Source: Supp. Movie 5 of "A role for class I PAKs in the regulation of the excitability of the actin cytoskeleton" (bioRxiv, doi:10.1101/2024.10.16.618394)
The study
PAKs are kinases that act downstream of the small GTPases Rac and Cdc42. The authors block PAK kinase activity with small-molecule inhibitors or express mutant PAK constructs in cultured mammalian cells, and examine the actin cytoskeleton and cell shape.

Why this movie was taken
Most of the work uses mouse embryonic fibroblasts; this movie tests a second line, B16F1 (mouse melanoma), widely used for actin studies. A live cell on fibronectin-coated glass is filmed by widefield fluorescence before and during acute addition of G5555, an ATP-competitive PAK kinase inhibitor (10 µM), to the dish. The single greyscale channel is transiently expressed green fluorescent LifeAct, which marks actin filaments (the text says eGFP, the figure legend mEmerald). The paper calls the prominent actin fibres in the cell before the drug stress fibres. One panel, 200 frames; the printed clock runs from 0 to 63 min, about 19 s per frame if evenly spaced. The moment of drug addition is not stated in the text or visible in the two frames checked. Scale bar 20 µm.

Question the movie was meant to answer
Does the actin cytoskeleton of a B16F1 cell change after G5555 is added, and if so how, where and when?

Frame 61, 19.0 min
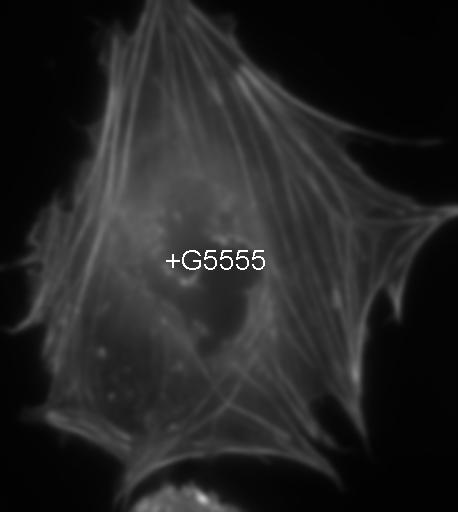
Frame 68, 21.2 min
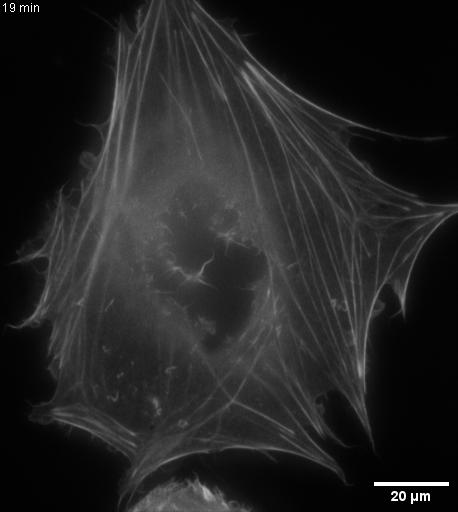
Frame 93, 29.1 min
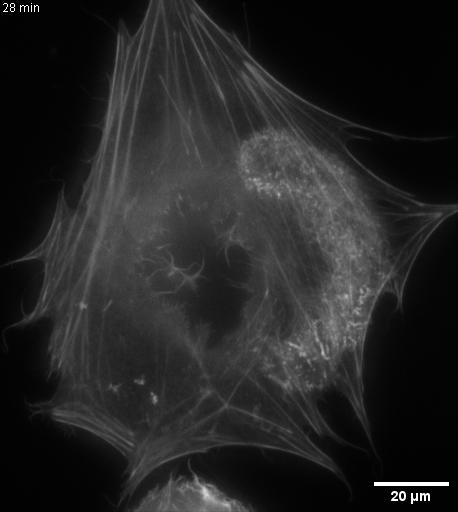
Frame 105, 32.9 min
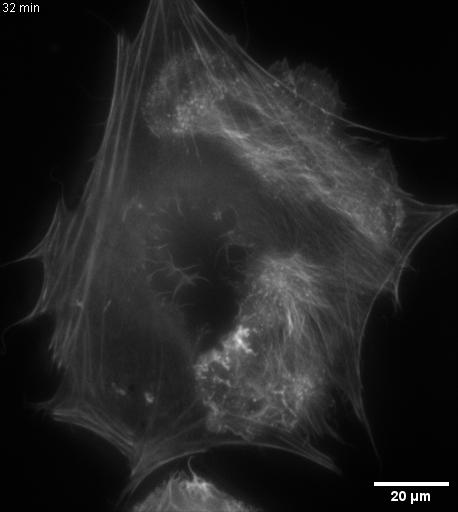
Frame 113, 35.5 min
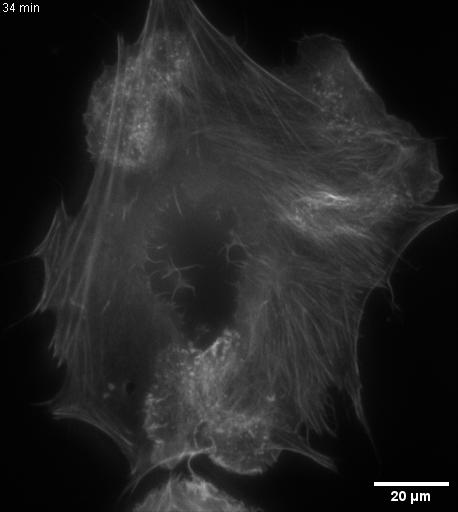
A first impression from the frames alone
Separate small actin patches ignite ahead of the first wave, and one fails. Seen: while the first wave is still a small patch (25.0 min), a second faint curled patch appears in the apron under the central area, roughly 25 µm away. It is weaker at 26.9 min and gone by 28.5 min. At 29.1-30.4 min another speckled or ring-like patch appears near the Y junction, ahead of the lower tip, and the wave occupies this area by 32.3 min. The notes describe only one origin. Inference: several sites firing within minutes fits a cell-wide drop in excitation threshold (drug or addition disturbance) better than one chance local event. The front may also advance partly by satellite ignition rather than only by continuous spread.

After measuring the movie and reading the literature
Brief side patches around the first actin wave
Small actin patches do flare and die near the newborn first wave in one drug-treated melanoma cell, but the same cell made 10 comparable patches before the drug, including one where the wave was later born, and on the path measured the wave spread continuously rather than hopping between patches.

The deciding tests, vehicle addition, more B16F1 cells and a PIP3 or Rac sensor, cannot be run on this paper's movies. What follows describes one cell, and no cause is shown.

When the PAK inhibitor G5555 is added, one actin wave is born right of the central dark area. The first reader saw weaker patches elsewhere and proposed that the drug makes the whole cell easier to excite, and that the wave may advance through satellite patches.

The patches are real. The one below the central area flares in frames 78-82, peaks at 88 against 68.7 +/- 1.5 before drug, and lasts about a minute and a half, 24.8 µm from the wave origin with no LifeAct bridge. It is not the repeated caption still, drift or a fibre changing focus. The main site started first. Two patches near the Y junction follow in frames 93-97. Of five large post-drug patches, three clearly fail, one nearly fades, and one has only half faded when the wave arrives.

The interpretation is not supported. First, the cell makes such patches without drug: one lights the same Y junction in frames 28-36, and a curled 30 µm2 flare in frames 52-57 sits 3.6 µm from where the wave is later born. After excluding the cell edge, nucleus, chronic specks and wave, patches over 10 µm2 number 10 before and 5 after, 1.06 versus 1.26 per 10,000 µm2.min (p=0.78). Against my reading, the largest patches are more frequent after drug (5 versus 5 events, 0.53 versus 1.26, p=0.17), and four of the five fall in frames 88-98, so a two-fold rise, or provocation by the growing wave, is not excluded. None falls in the first ten post-drug frames.

Second, on the one line measured, the front is continuous, and the isolated patches have gone or nearly gone before it arrives.

Elsewhere, the only other filmed onset, in a fibroblast, shows one site but at one frame a minute. Separate rings arise in two of five other movies, in cells already waving, and the paper shows one in Fig. 3C. For this movie it mentions a single wave that splits. Failed actin spots below a threshold are known from Dictyostelium models.

I judge these patches part of the cell's background most likely (0.6), with drug-caused aborted nucleation at 0.25. The lead worth keeping is narrower: a spot that flared and died before drug lies beside the spot that spread after it. That is one pair of events.

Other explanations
1. Drug-lowered threshold causing aborted wave nucleations: fits speckled texture, the largest-patch point estimate and the source's PI3K mechanism; against: overall rate unchanged within error, 0 of 5 large patches in the first 10 post-drug frames, pre-drug look-alikes, no vehicle control. About 0.25.
2. The growing wave itself provokes nearby patches (tension, shared pool, diffusing signal): fits 4 of 5 large patches falling in frames 88-98 while the wave is large; post hoc, 5 events. About 0.1.
3. Satellite ignition carries the front: the one kymograph line measured shows a continuous front over roughly 25-30 µm, frames 87-105 (read by eye), reaching the Y-junction patches after one had gone and one had nearly gone. The x237 y413 patch had only half faded, so merging there is not excluded. About 0.03.
4. Artefact: sharp, changing frames, drift under 1 px between frames 71 and 81, stable mean intensity, neighbouring fibres not brightening by eye. About 0.02.
5. Medium addition as the stimulus: untested here; DMSO did not raise lamellipodia in fixed MEFs, which does not test B16F1 patches.

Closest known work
Nearest: PMC12273633 (opened), the published source: same movie, one wave that splits, separate small rings in MEFs; it does not count patches or note pre-drug flares. PMC3669376 (opened): Dictyostelium wave model in which actin spots below a threshold fail and stronger ones become waves; same idea, no PAK drug, no mammalian cell. PMC6413885 (opened): Dictyostelium excitable networks, threshold sets speed and range, cytoskeletal puncta fire without spreading; no PAK drug. PMC4289068 (opened): fibroblast circular dorsal ruffles start from points, several per cell can merge or annihilate. PMC5154761 (abstract only): PIP3/Ras/Rac patches template waves and cups. Left as new: only the description, in one B16F1 cell, of failed patches before and after PAK inhibition, with one pre-drug flare near the later wave origin.

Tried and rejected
A check: wave mask swallowed the apron patch and chronic specks dominated; rejected. A check: mask limited to the main wave, but pre-drug edge ruffles and a nuclear-rim drift event inflated the pre count; replaced by a check, which still recovers the apron patch (dF/F 0.32, 39 µm2) as positive control. In the left chronic-speck zone the rate also did not rise (14.99 vs 10.88). No bridge between apron patch and wave, no hopping of the front on the line measured. No early second site in Movie 2, too slow to count. Literature searches gave no direct report in PAK-inhibited or B16F1 cells.

